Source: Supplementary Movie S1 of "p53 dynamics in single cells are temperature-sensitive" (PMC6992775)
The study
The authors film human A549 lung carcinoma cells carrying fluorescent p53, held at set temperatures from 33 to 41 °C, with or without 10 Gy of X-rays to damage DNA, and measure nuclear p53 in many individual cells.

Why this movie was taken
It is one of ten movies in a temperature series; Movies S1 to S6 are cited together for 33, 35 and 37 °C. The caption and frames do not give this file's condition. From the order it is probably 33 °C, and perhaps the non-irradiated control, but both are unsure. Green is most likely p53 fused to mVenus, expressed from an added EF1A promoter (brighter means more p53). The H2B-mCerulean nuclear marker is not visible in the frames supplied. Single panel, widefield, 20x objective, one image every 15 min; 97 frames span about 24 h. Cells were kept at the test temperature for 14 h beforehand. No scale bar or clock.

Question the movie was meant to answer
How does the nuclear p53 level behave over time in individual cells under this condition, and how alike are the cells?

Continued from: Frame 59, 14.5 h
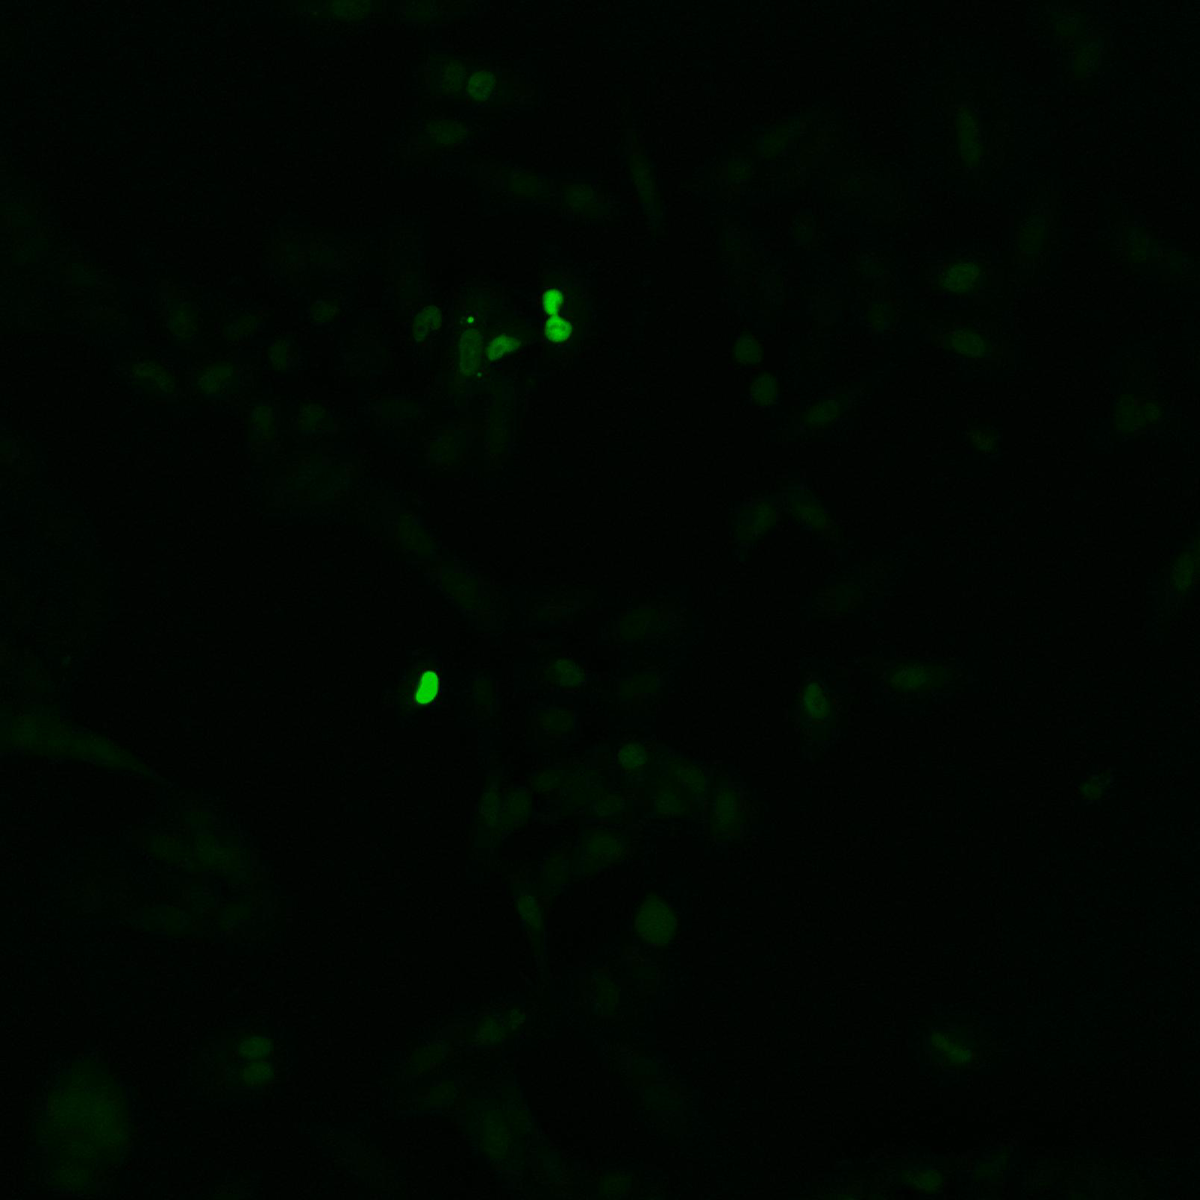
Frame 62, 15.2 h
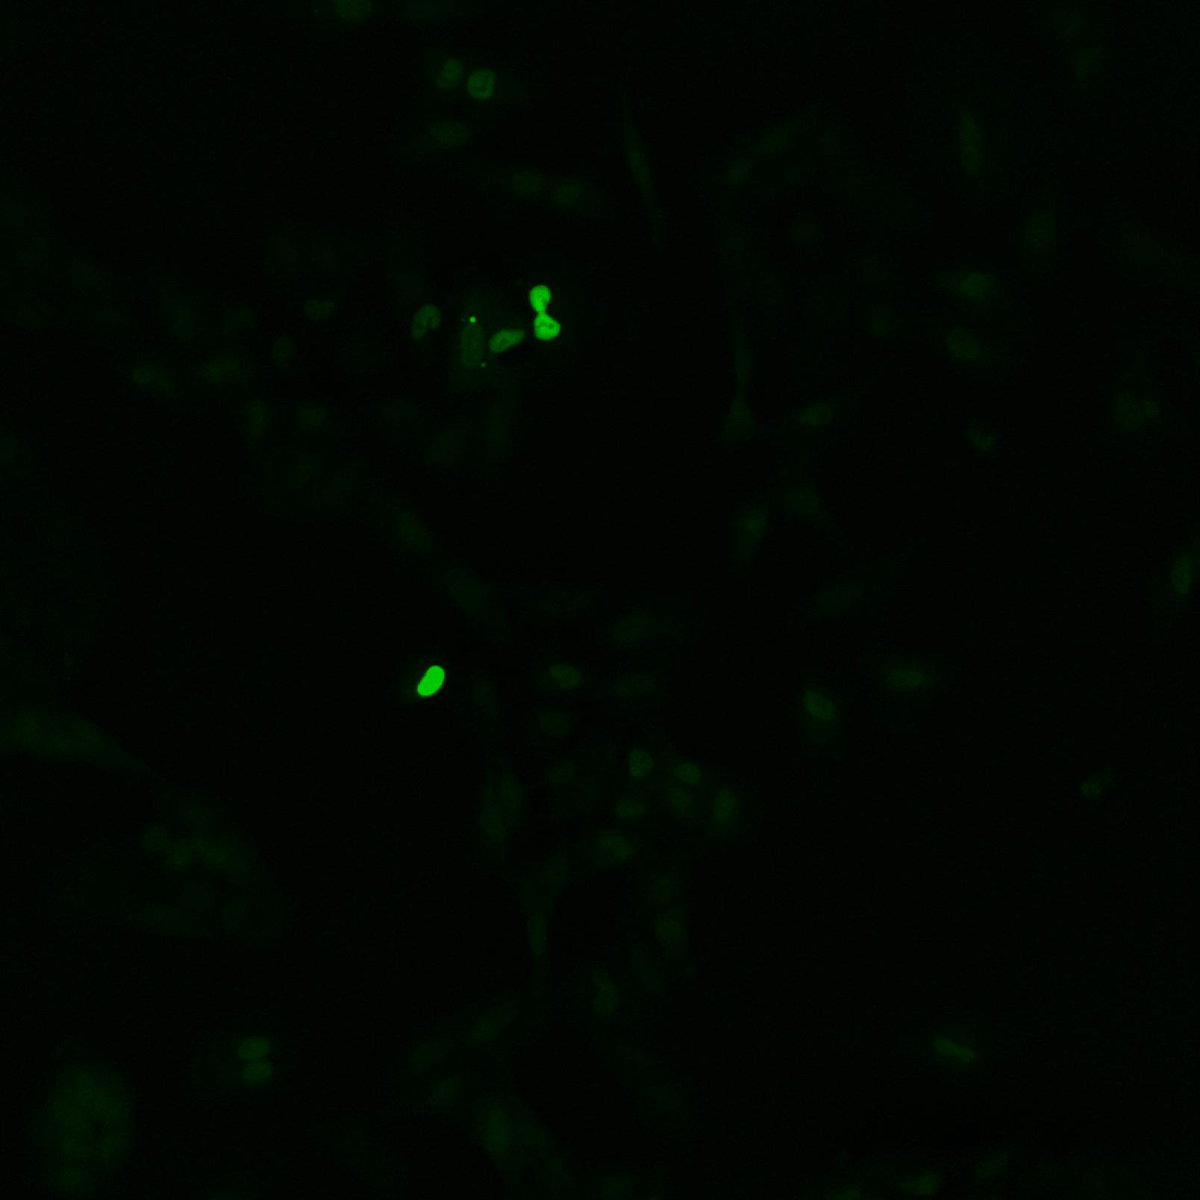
Low-p53 cells complete mitosis and flatten quickly. The cell that rounded up below the divided group is two daughters by 14.8 h, confirming the earlier guess, and both have spread and dimmed by 15.0 h. The newest daughters beyond the cluster, still round at 14.5 h, stretch into thin, faint cells by 14.8 h, one drawing out a long process as it re-attaches. Such a sudden loss of brightness again fits thinning more than p53 destruction.

The speck-bearing nucleus keeps dimming while its specks persist, and its bright neighbour fades a little too; slow p53 degradation probably contributes. The pinched nucleus sits in a trough. In the pair above the cluster, the brighter nucleus reaches its highest p53 near 15.0 h, while its faint partner starts to brighten and becomes distinct. Because other nuclei are falling at the same time, a shift in focus cannot readily explain this; p53 is probably accumulating in each of the pair on its own schedule.

The brightest nucleus remains at the image's ceiling. The paired bodies briefly press together, then draw apart again, still joined at their narrow point and still not dividing.

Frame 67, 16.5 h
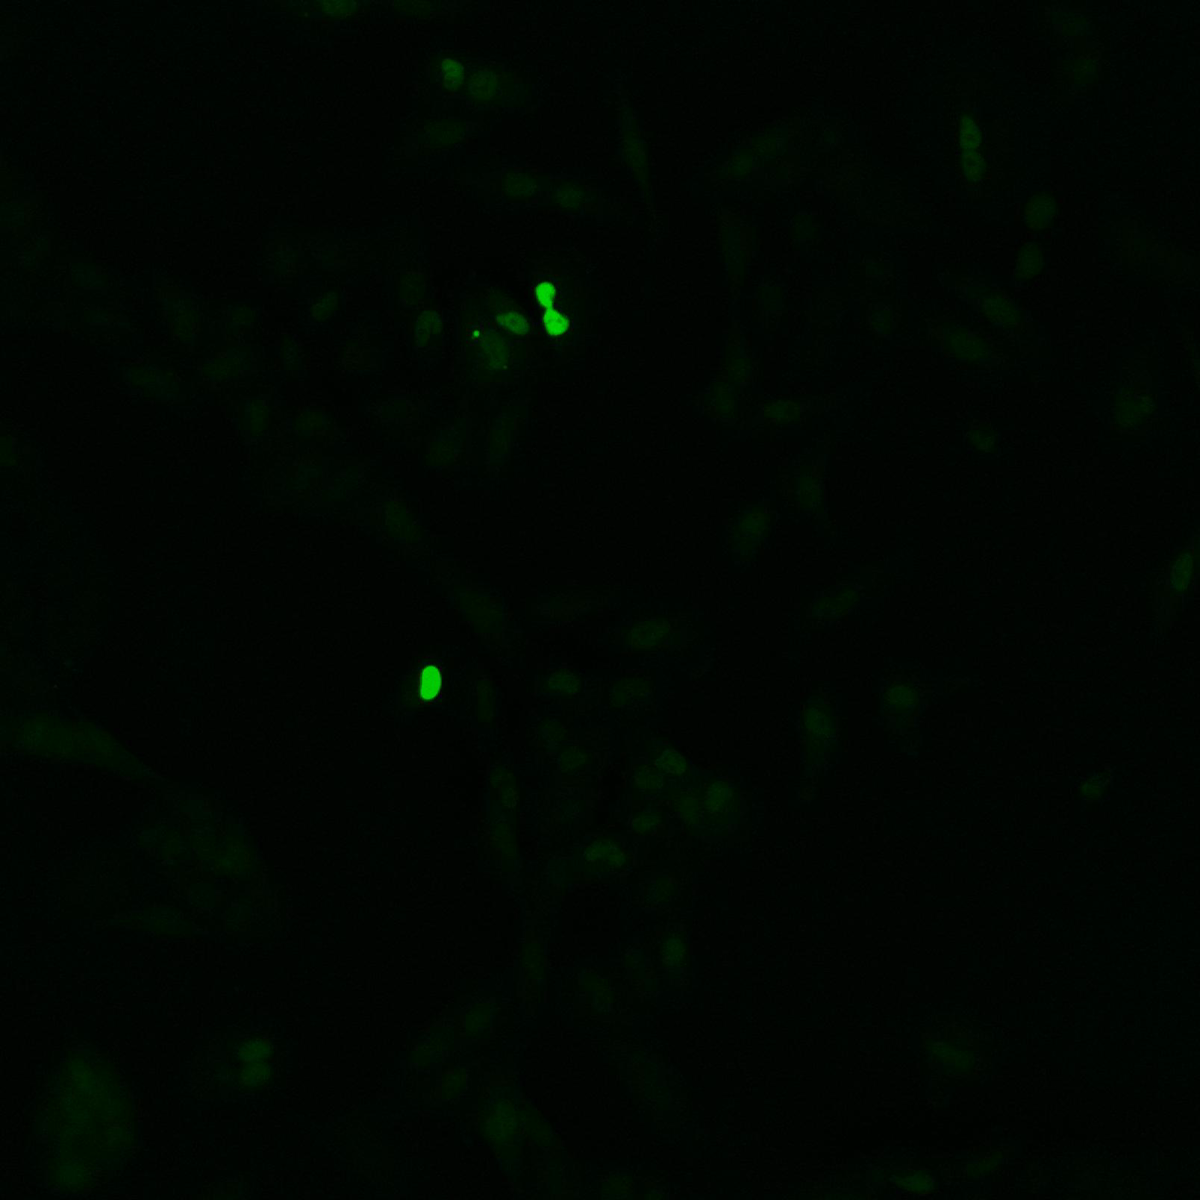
P53 keeps changing cell by cell rather than in step. In the pair above the cluster, the brighter nucleus loses nearly half its brightness while its partner nearly doubles, so by 16.5 h their ranking has reversed. Focus would not easily drive close neighbours in opposite directions; one is probably ending a p53 pulse as the other begins one. The pair appears to descend from the cell that divided there at about 2.8 h, so even probable sisters do not share timing. The distant pinched nucleus doubles its p53, most clearly from 16.0 h, at unchanged area, starting a fourth rise, and shows two lobes again.

Beside that pinched nucleus, a low-p53 cell swells into a smooth oval by 16.2 h and is two daughters by 16.5 h, so cycling continues.

The brightest nucleus only turns, still at the image's ceiling. The paired bodies now approach that ceiling too after some 11 h of climbing, and stay linked by a narrow, signal-filled neck, so a single lobed nucleus remains possible. The speck-bearing nucleus stays dim, while its neighbour shows a dark interior patch, probably a nucleolus, which holds little p53.

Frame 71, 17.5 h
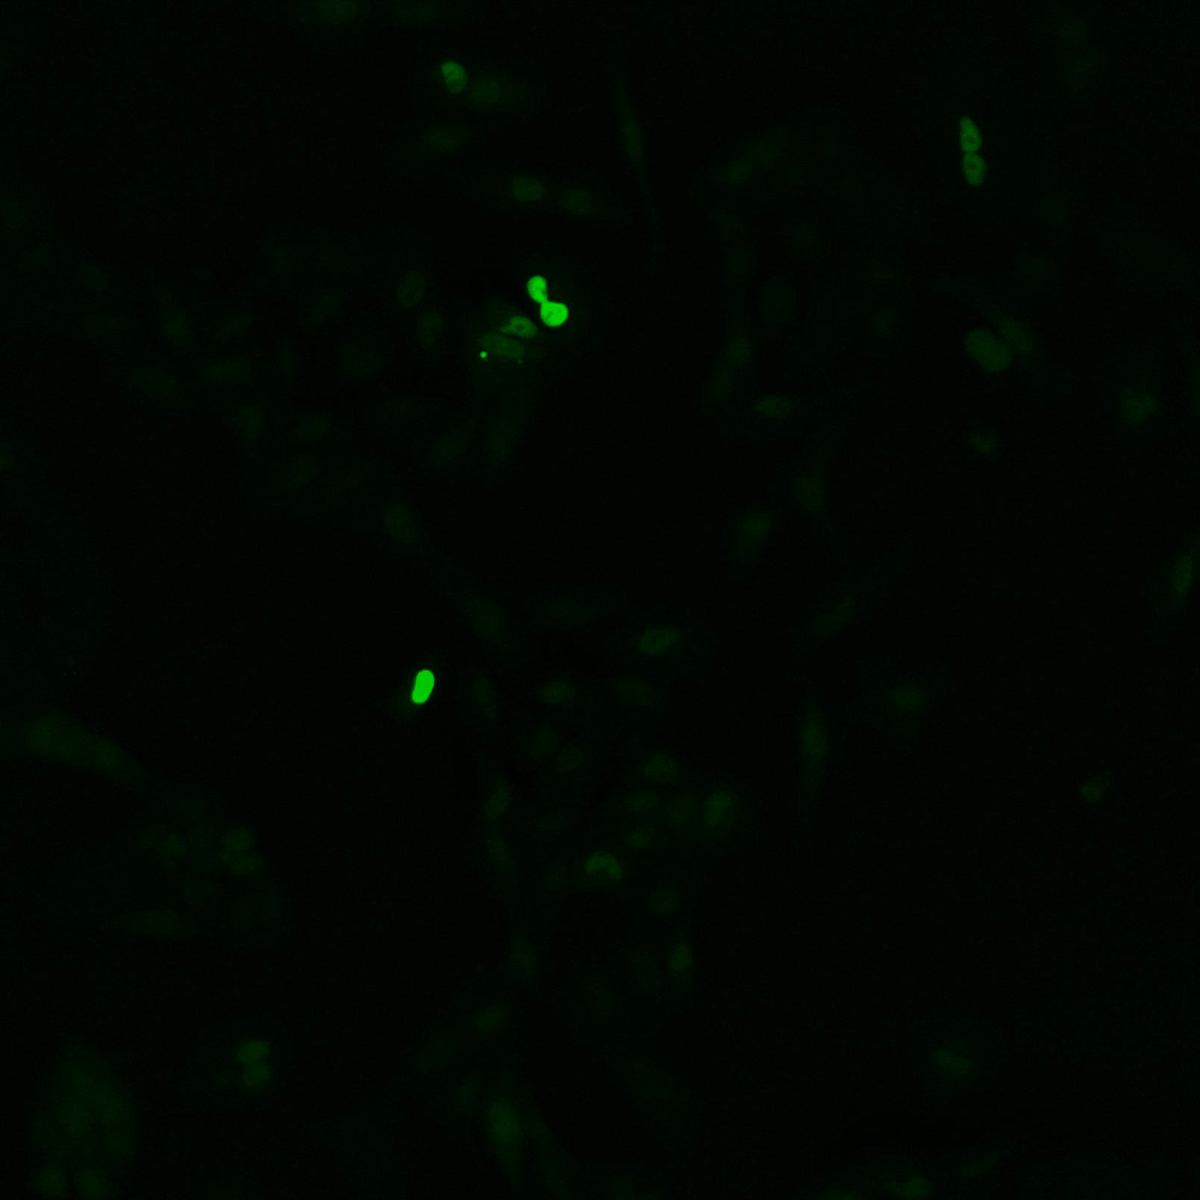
Low-p53 cells are still cycling while p53 pulses in a few non-dividing ones. The daughters born beside the distant pinched nucleus by 16.5 h spread and lose most of their brightness by 16.8 h, again too fast and too closely tied to flattening to need p53 destruction. Below them, another cell swells into a smooth, evenly filled oval by 17.2 h and is still unsplit at 17.5 h, so it is probably entering mitosis. In the colony at the lower left, a cell brightens by 17.0 h and appears as two small bodies by 17.5 h, probably a division.

The pinched nucleus doubles its p53 within the hour, sharpening into two lobes at constant area, so its fourth rise already exceeds the earlier peaks. Above the cluster, the second nucleus of the pair keeps brightening while its partner stays low. The brightest nucleus remains at the image's ceiling, and the cluster's two bodies, now also near it, keep a signal-filled neck as they turn, which swings the balance back toward one lobed nucleus. The speck-bearing nucleus may be starting to regain p53. Its neighbour bends and becomes indented, probably as crowded cells deform each other, so its modest brightness changes cannot be read simply as p53 turnover.

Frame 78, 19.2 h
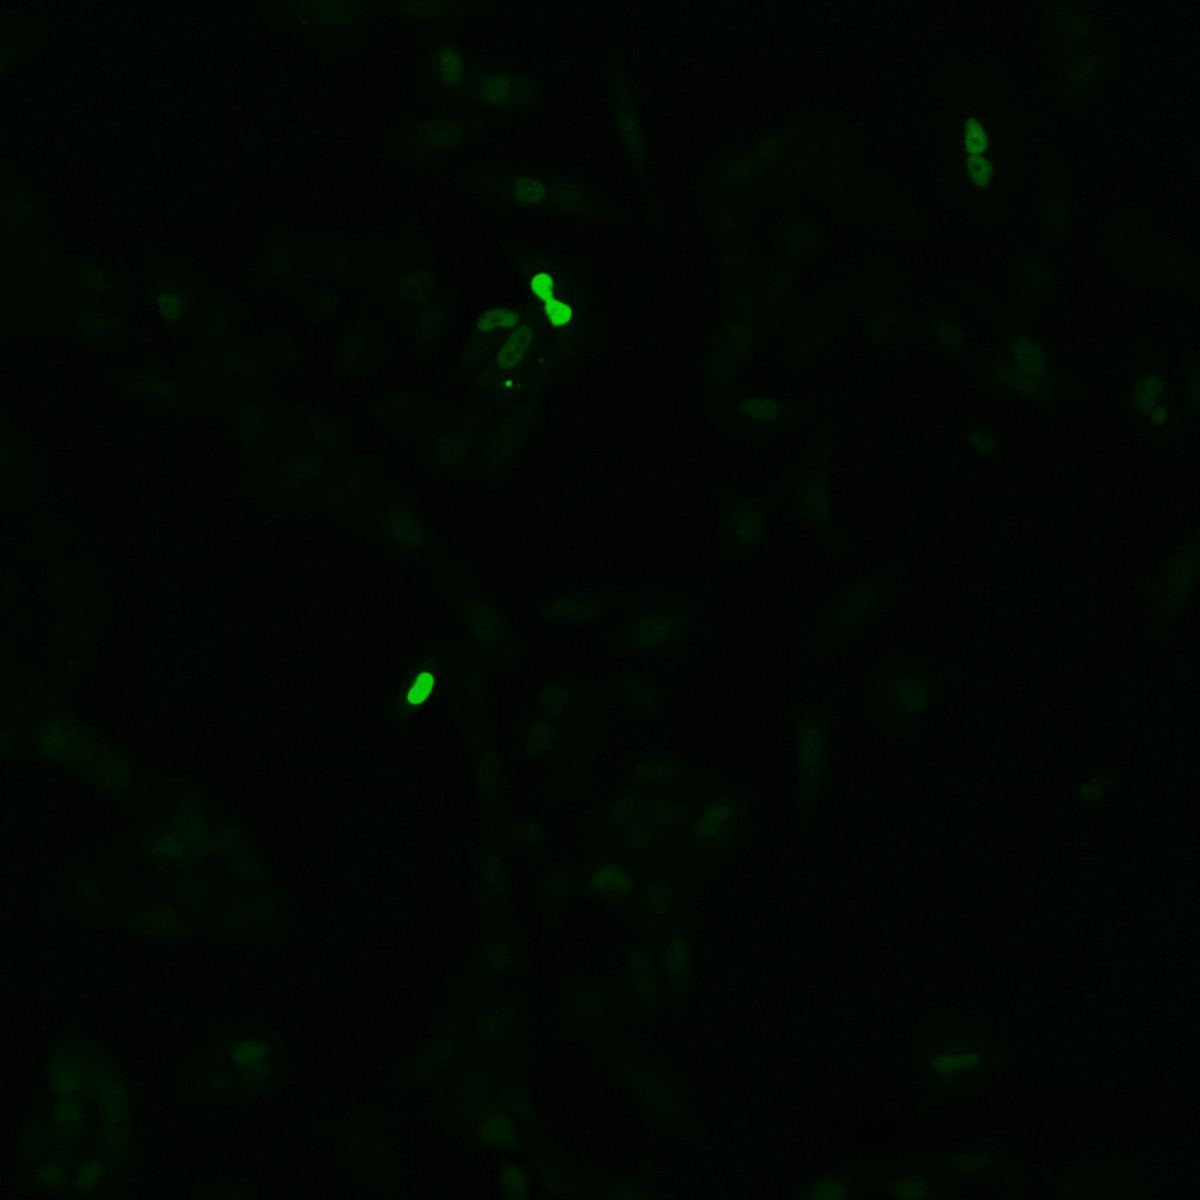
Two non-dividing cells reach new p53 peaks at nearly the same time. The distant pinched nucleus climbs to its highest level yet near 18.8-19.0 h, about 6.5 h after its third peak, with dark patches that are probably nucleoli; its area does not shrink enough to explain the gain. The speck-bearing nucleus, broad and blurred at 17.5 h, becomes a distinct, elongated body by 18.5 h and tilts as its specks travel to one end. Reshaping sharpens it, but this recovery comes about 6 h after its peak near 12.5 h, as that one came about 5 h after a peak near 7.3 h, so repeated p53 pulses are the better reading. Its neighbour slides away and stretches into a curved, somewhat dimmer shape. Other cells are out of step: the second nucleus of the pair above the cluster peaks near 17.8 h and then falls.

The cell suspected of entering mitosis near the pinched nucleus appears split by 17.8 h, and its daughters are faint by 18.0 h, again consistent with rapid flattening.

The brightest nucleus stays at the image's ceiling, so p53 remains high but small swings could be hidden. The cluster's two bodies keep their signal-filled neck and high p53, further favouring one lobed nucleus.

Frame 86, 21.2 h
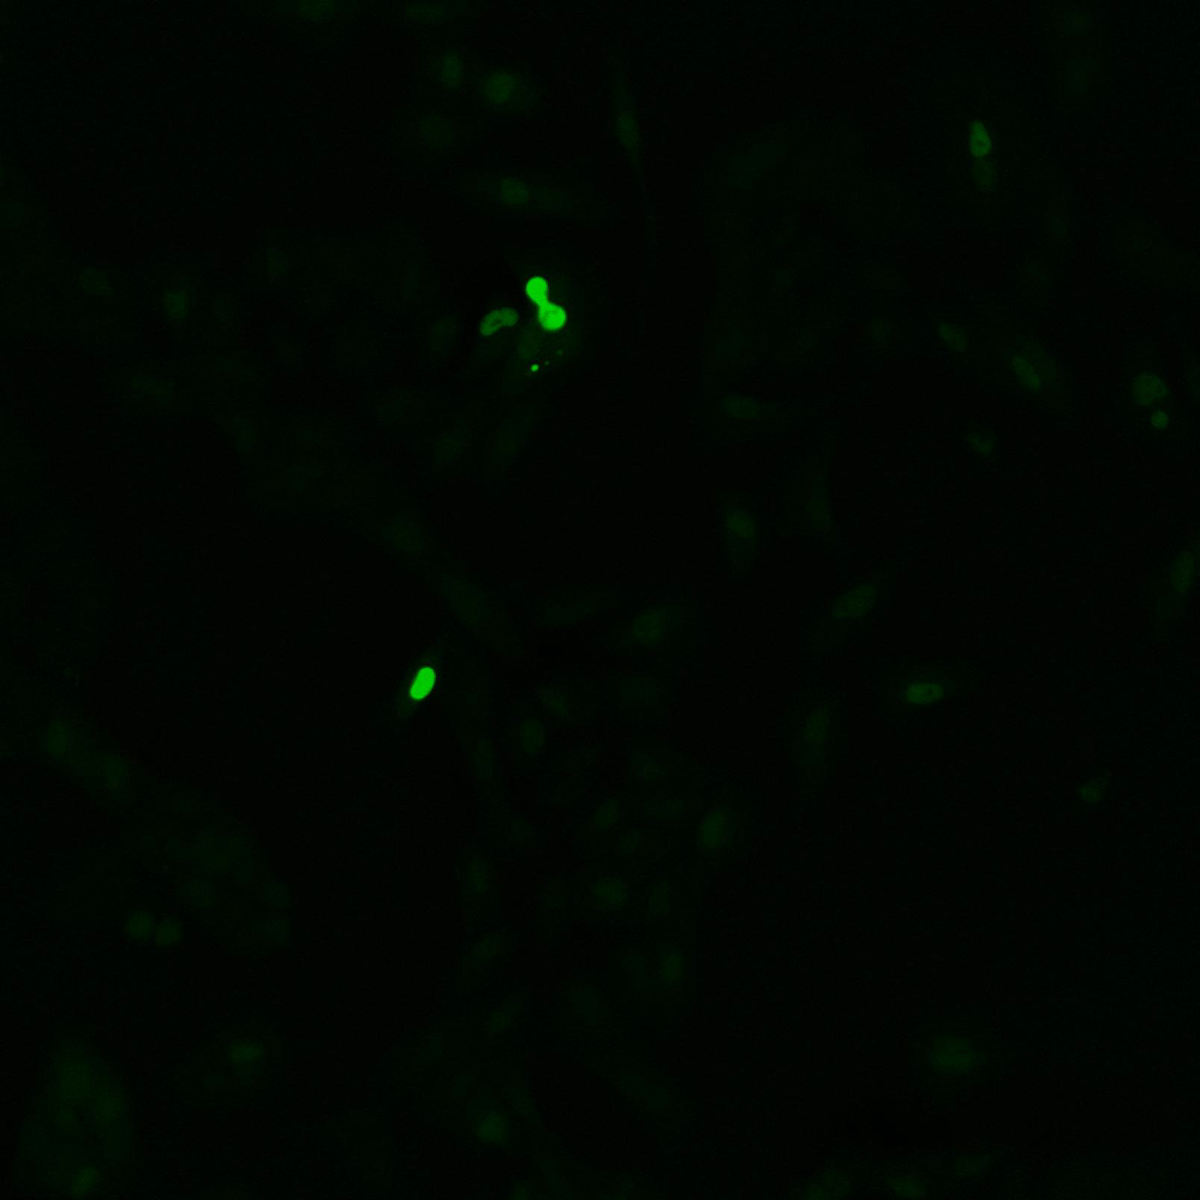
P53 is declining in two cells that had just peaked. The speck-bearing nucleus is clear at 19.5 h and barely stands out by 21.2 h, while its specks persist beside it. Degradation, the falling phase of another pulse, probably contributes, although the nucleus also blurs as it slips against the high-p53 lobed one. Its other neighbour keeps its signal and dark interior, so the loss is not shared.

The distant pinched nucleus enters its fourth fall, and unequally: one lobe dims from about 19.5 h and is very faint by 21.2 h, while the other remains distinct but is fading too. Lobes of one nucleus should share p53, so two separate nuclei now seem more likely, unless one lobe flattened or left focus; the closely matched earlier pulses would then reflect one shared cytoplasm. Two low-p53 nuclei between it and the brightest cell's level become clearer instead, one of them nearly doubling its brightness.

A cell in the lower-left colony rounds by 20.5 h and is a close pair by 21.2 h, probably another division. The brightest nucleus and the lobed one both remain at the image's ceiling, and the lobed one keeps its neck, so no large fall occurs in either.

